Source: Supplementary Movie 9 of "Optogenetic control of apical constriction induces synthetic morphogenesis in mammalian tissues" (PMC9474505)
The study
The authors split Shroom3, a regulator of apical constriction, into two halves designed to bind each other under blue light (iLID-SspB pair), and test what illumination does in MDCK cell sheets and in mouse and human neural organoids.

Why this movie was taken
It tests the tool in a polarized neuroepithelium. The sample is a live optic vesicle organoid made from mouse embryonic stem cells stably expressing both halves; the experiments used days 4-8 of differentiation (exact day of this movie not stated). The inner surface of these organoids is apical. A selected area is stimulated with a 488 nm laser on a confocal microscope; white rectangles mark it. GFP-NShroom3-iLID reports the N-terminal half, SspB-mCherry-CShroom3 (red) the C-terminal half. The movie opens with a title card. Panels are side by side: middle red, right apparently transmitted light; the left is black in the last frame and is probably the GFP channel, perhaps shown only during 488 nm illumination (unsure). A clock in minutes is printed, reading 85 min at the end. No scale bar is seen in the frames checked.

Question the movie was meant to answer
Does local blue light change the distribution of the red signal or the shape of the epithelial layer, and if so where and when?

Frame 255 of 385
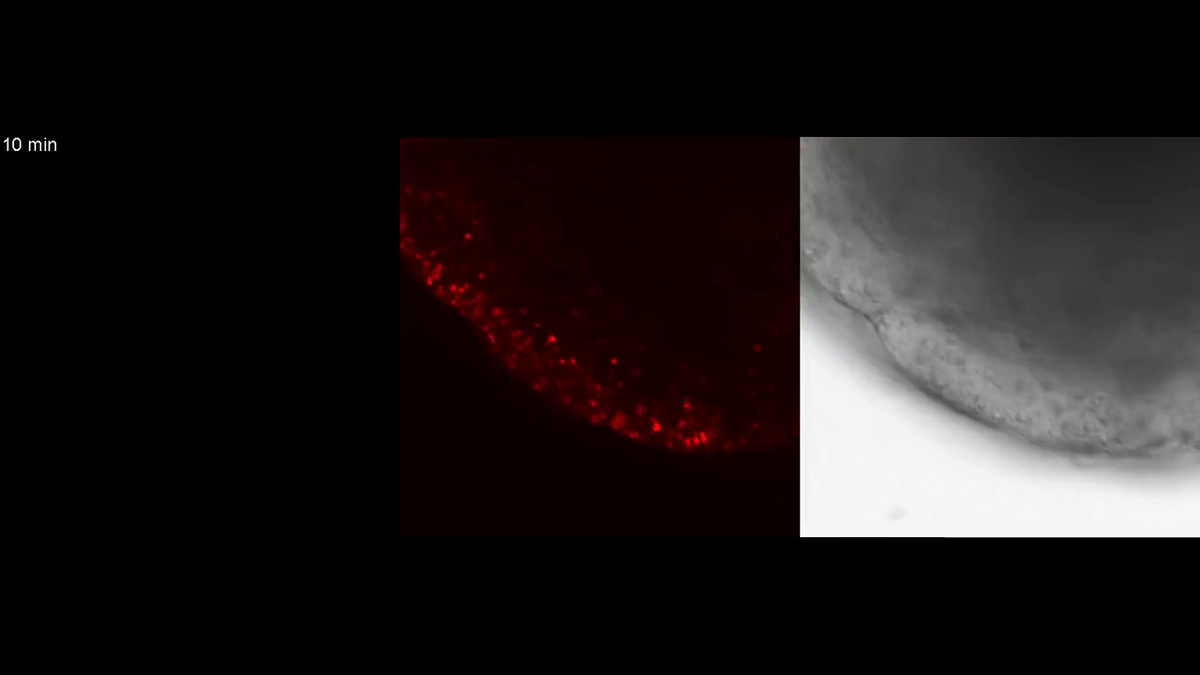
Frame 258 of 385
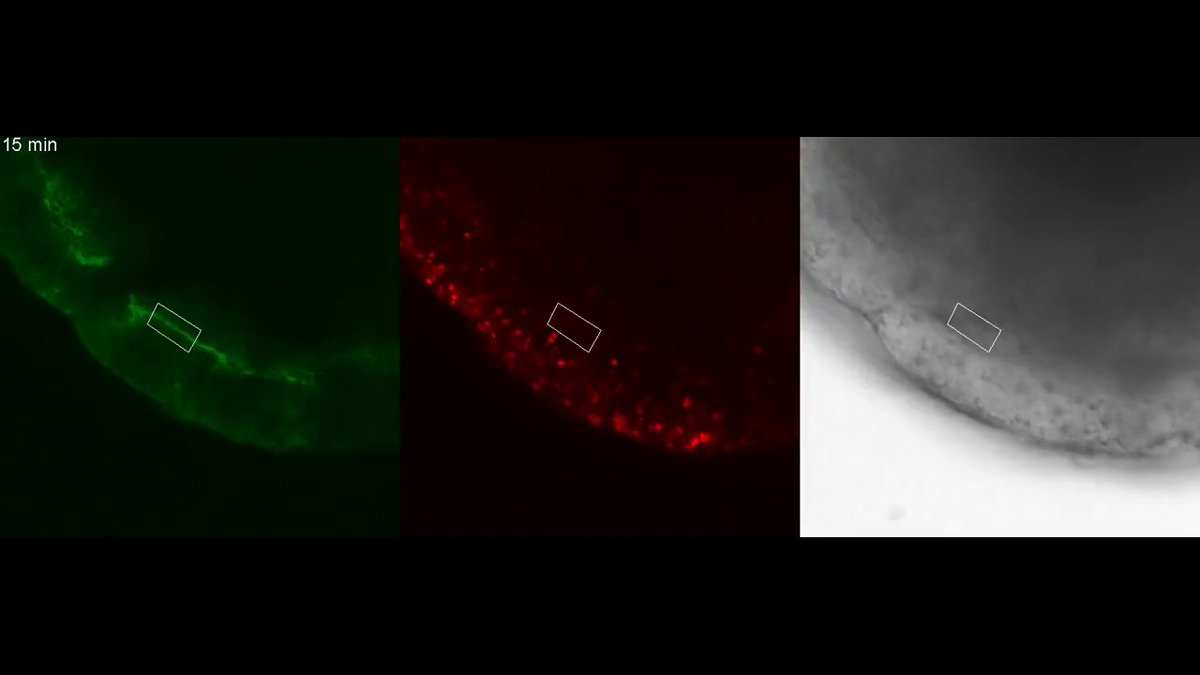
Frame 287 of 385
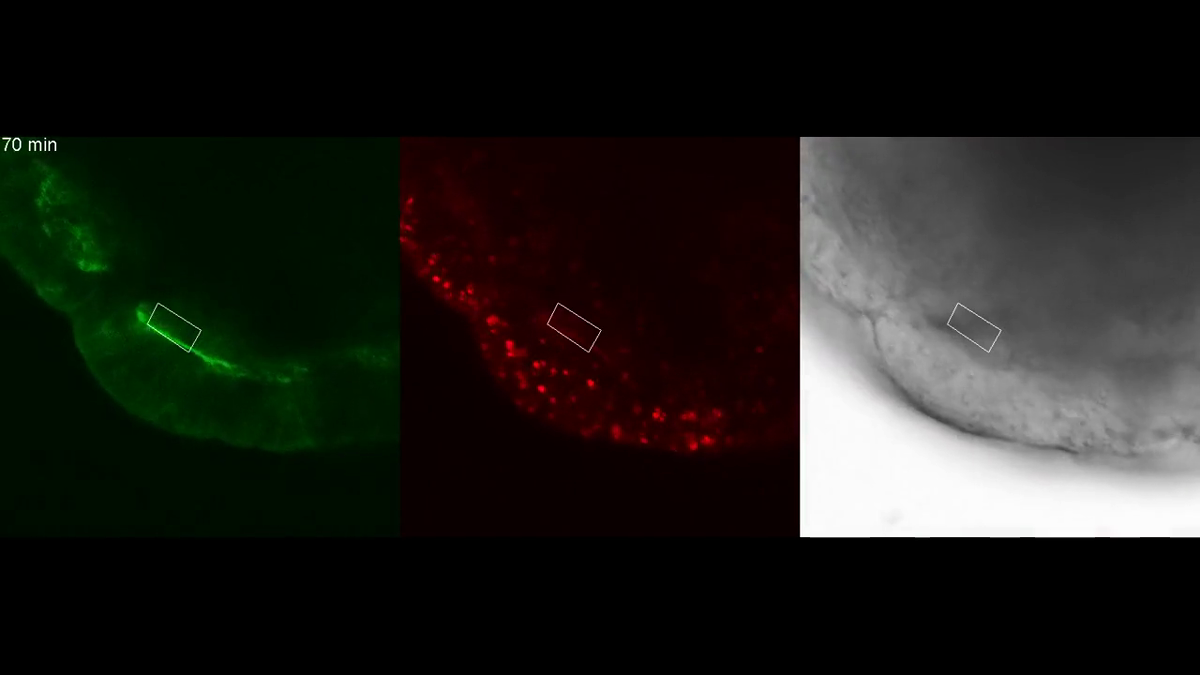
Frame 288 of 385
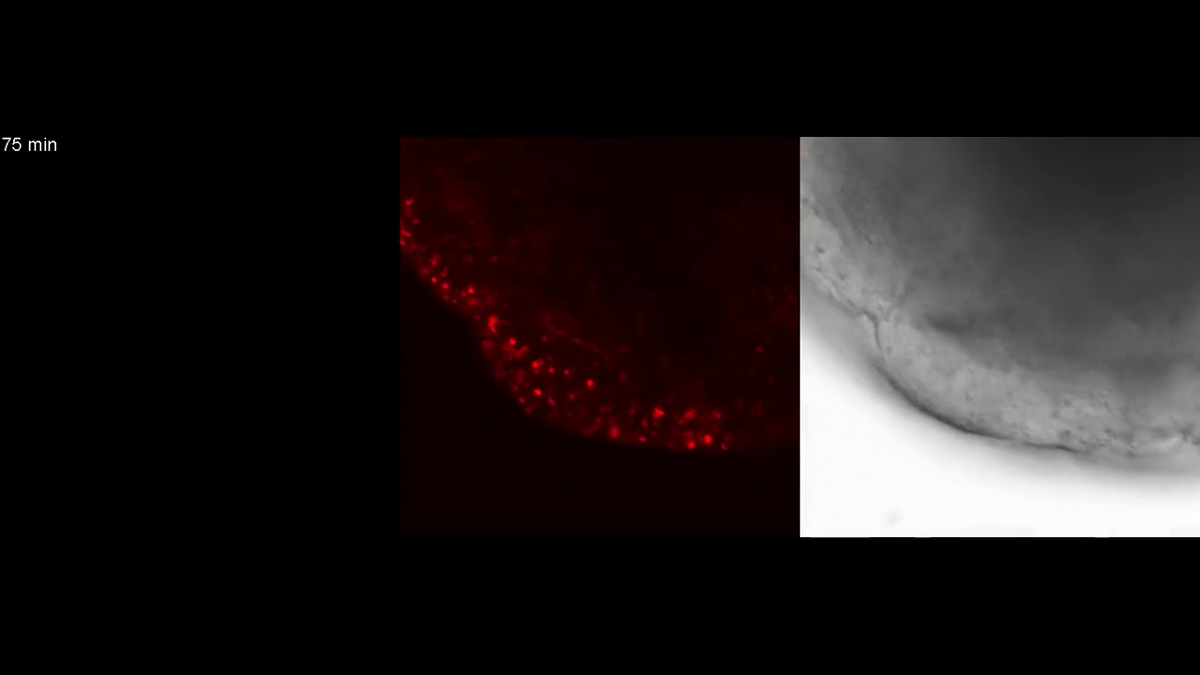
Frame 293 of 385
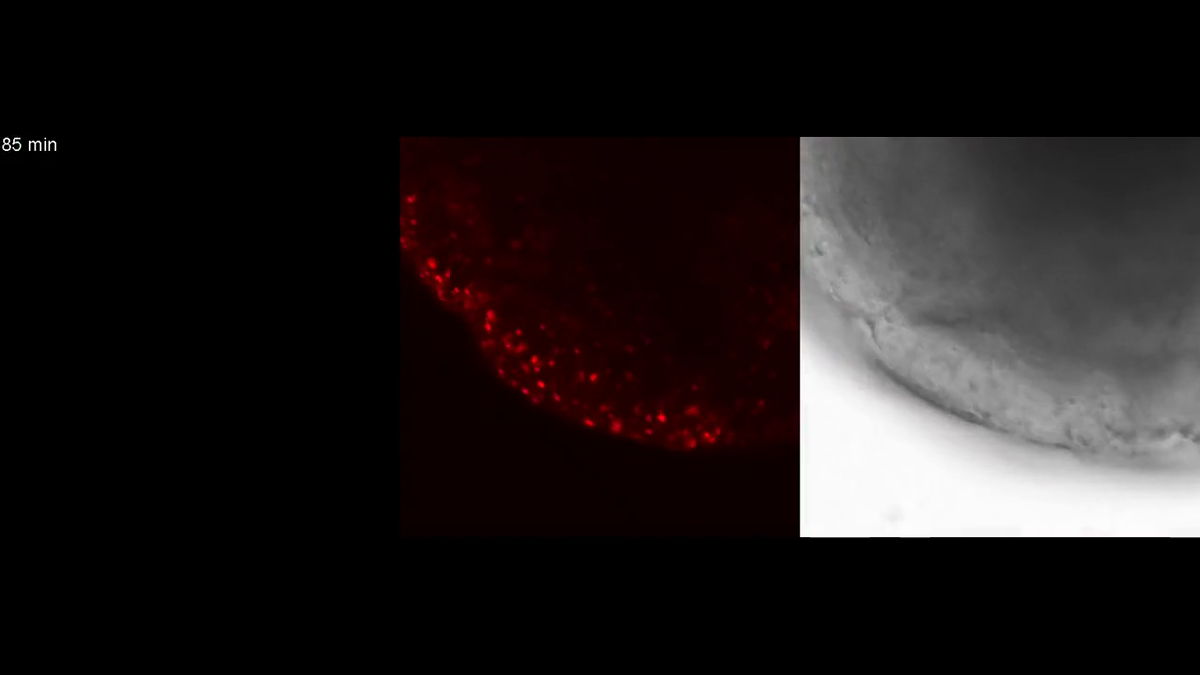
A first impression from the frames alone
The contracting apex moves toward the basal side, carried outward by the bending sheet. Seen: between 15 and 20 min the apical line, the puncta at all depths and the basal surface move outward together. By 70 min the apical line has moved about half as far as the basal surface. The line's hooked end near the fold draws in. Established: a line under tension along a wall that is concave toward the lumen is pulled toward its chord, that is, into the lumen. Inference: outward motion suggests a bending moment. Narrowed apices would wedge the cells, and the sheet would buckle outward between two held ends, rather than a cable simply straightening. The direction matches evagination, so apical constriction facing a lumen may help a vesicle wall bulge outward. Lumen pressure, or a hinge at the fold, could decide the direction.

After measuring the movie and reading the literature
Light-contracted organoid wall patch shifts outward
In one mouse eye organoid, a patch of wall whose inner surface was made to contract with blue light shifted outward within five minutes, its outer surface finally moving about twice as far as its inner one, and about half of the outer shift reversed within 15 minutes of darkness; why it moved outward was not tested.

The outward bending cause is untested: there are no z-stacks, cell outlines, lumen puncture or unlit organoid, and the only curvature test possible was null. The movement itself is real in one organoid.

In this organoid the apical surface lines the lumen. After light on a small apical patch, the apical line moved basally by 6 px in the first 5 min and 10.7 px by 70 min; the basal edge moved 7.5 and then 21.5 px, a ratio of 0.50. The red channel, available before, during and after light, shows the same basal shift (22 px against about 1 px scatter) and loses half in 15 min of darkness. The transmitted outline moves out and back. Reference areas drift by up to 2 px, and one neighbouring apical patch by about 4 px, well below the effect. The movie repeats the same 18 time points three times.

The first step is mostly translation of the wall; thickening reaches about 14% by 40 min and stops (derived), matching the paper's 14.3%. Fig. 5b shows the displaced apex but brackets only thickness. Thickness explains half of the basal displacement; outward motion of the apex is the other half.

Does contraction bend the wall? The basal edge clearly bulges. But the apical line was almost straight at the start, with a bow near 1 px over 95 px, and the bow barely changed; instead the line tilted, the fold side moving more (fit). So the first reader's argument, that a tense line should have moved lumenward, has little force here, and a hinge at the fold is a serious rival. The oblique single plane at 10x may exaggerate the shift.

Other movies do not add support. In Movie 11, the only other local stimulation of an optic vesicle, no outward apical shift is seen, though drift and display changes make it weak. In Movie 10, with whole-vesicle light, the apical ring moves lumenward in the vesicle measured. The paper says apical-outside organoids move inward, which fits a polarity rule, but I did not measure that.

The principle is known. Thyroid buds use SHROOM3-dependent apical constriction to bulge away from the gut lumen; bird airways and a crypt model agree. Optic vesicle accounts instead invoke cell shortening or basal constriction. What remains new is small: an undescribed, minutes-scale, partly reversible outward shift in one published organoid. Z-stacks of several locally lit organoids, near and far from folds, would decide.

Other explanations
1. Fold or hinge, or sideways compression by neighbours. For: fold notch beside the bulge deepens by eye, the apical line tilts with the fold side moving more. Against: basal displacement peaks near the box, not at the fold. 0.22.
2. Change of optical section. For: single plane, 10x, transmitted edge about 18 px outside the GFP edge and moving 15 px against 21.5. Against: light-locked, partly reversible, transmitted outline moves too, remote edge nearly still. May inflate the size. 0.17.
3. Lumen pressure. Direction fits; no test here. Movie 10 shows lumen shrinkage under whole-vesicle light, which neither proves nor excludes it. 0.07.
4. Drift or light toxicity. Against: drift up to about 2 px versus 10-22 px, and recovery in dark. 0.04.
Pure thickening with a fixed apex is rejected in this organoid by the 10.7 px apical shift.

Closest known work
PMC9474505 (source, opened): same organoid; thickening reported, outward shift visible but not described.
PMC4823982 (opened passages), nearest in principle: SHROOM3-dependent apical constriction accompanies thyroid bud outgrowth away from the foregut lumen; in Shroom3 mutants the bud protrudes into the lumen. Left as new: minutes-scale, light-driven gain of function in one neuroepithelium, with partial reversal.
PMC4882856 (opened passages): bird lung buds form outward by apical constriction; fixed tissue.
PMC11999871 (opened passages): intestinal organoid model, apical-basal tension difference gives preferred curvature, with lumen volume as co-control.
PMC3898423 (opened passages): zebrafish optic vesicle apices move laterally as cells shorten; here the wall thickens.
PMC9742543 (opened passages): review tying mouse optic vesicle evagination to basal constriction.

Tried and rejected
First profiles used wrong box corners and were discarded, redone in a check. Apical-box patch tracking locked onto the drawn outline. Apical recovery after light-off is untested: the red line fades by 80 min. The apical-curvature claim in my first draft is withdrawn: the change is about 0.4 px. Movie 11: tubulin edges contaminated by GFP and outline, bead drift about 13 px, GFP inner edge essentially unchanged. Movie 10 outer radius too noisy.

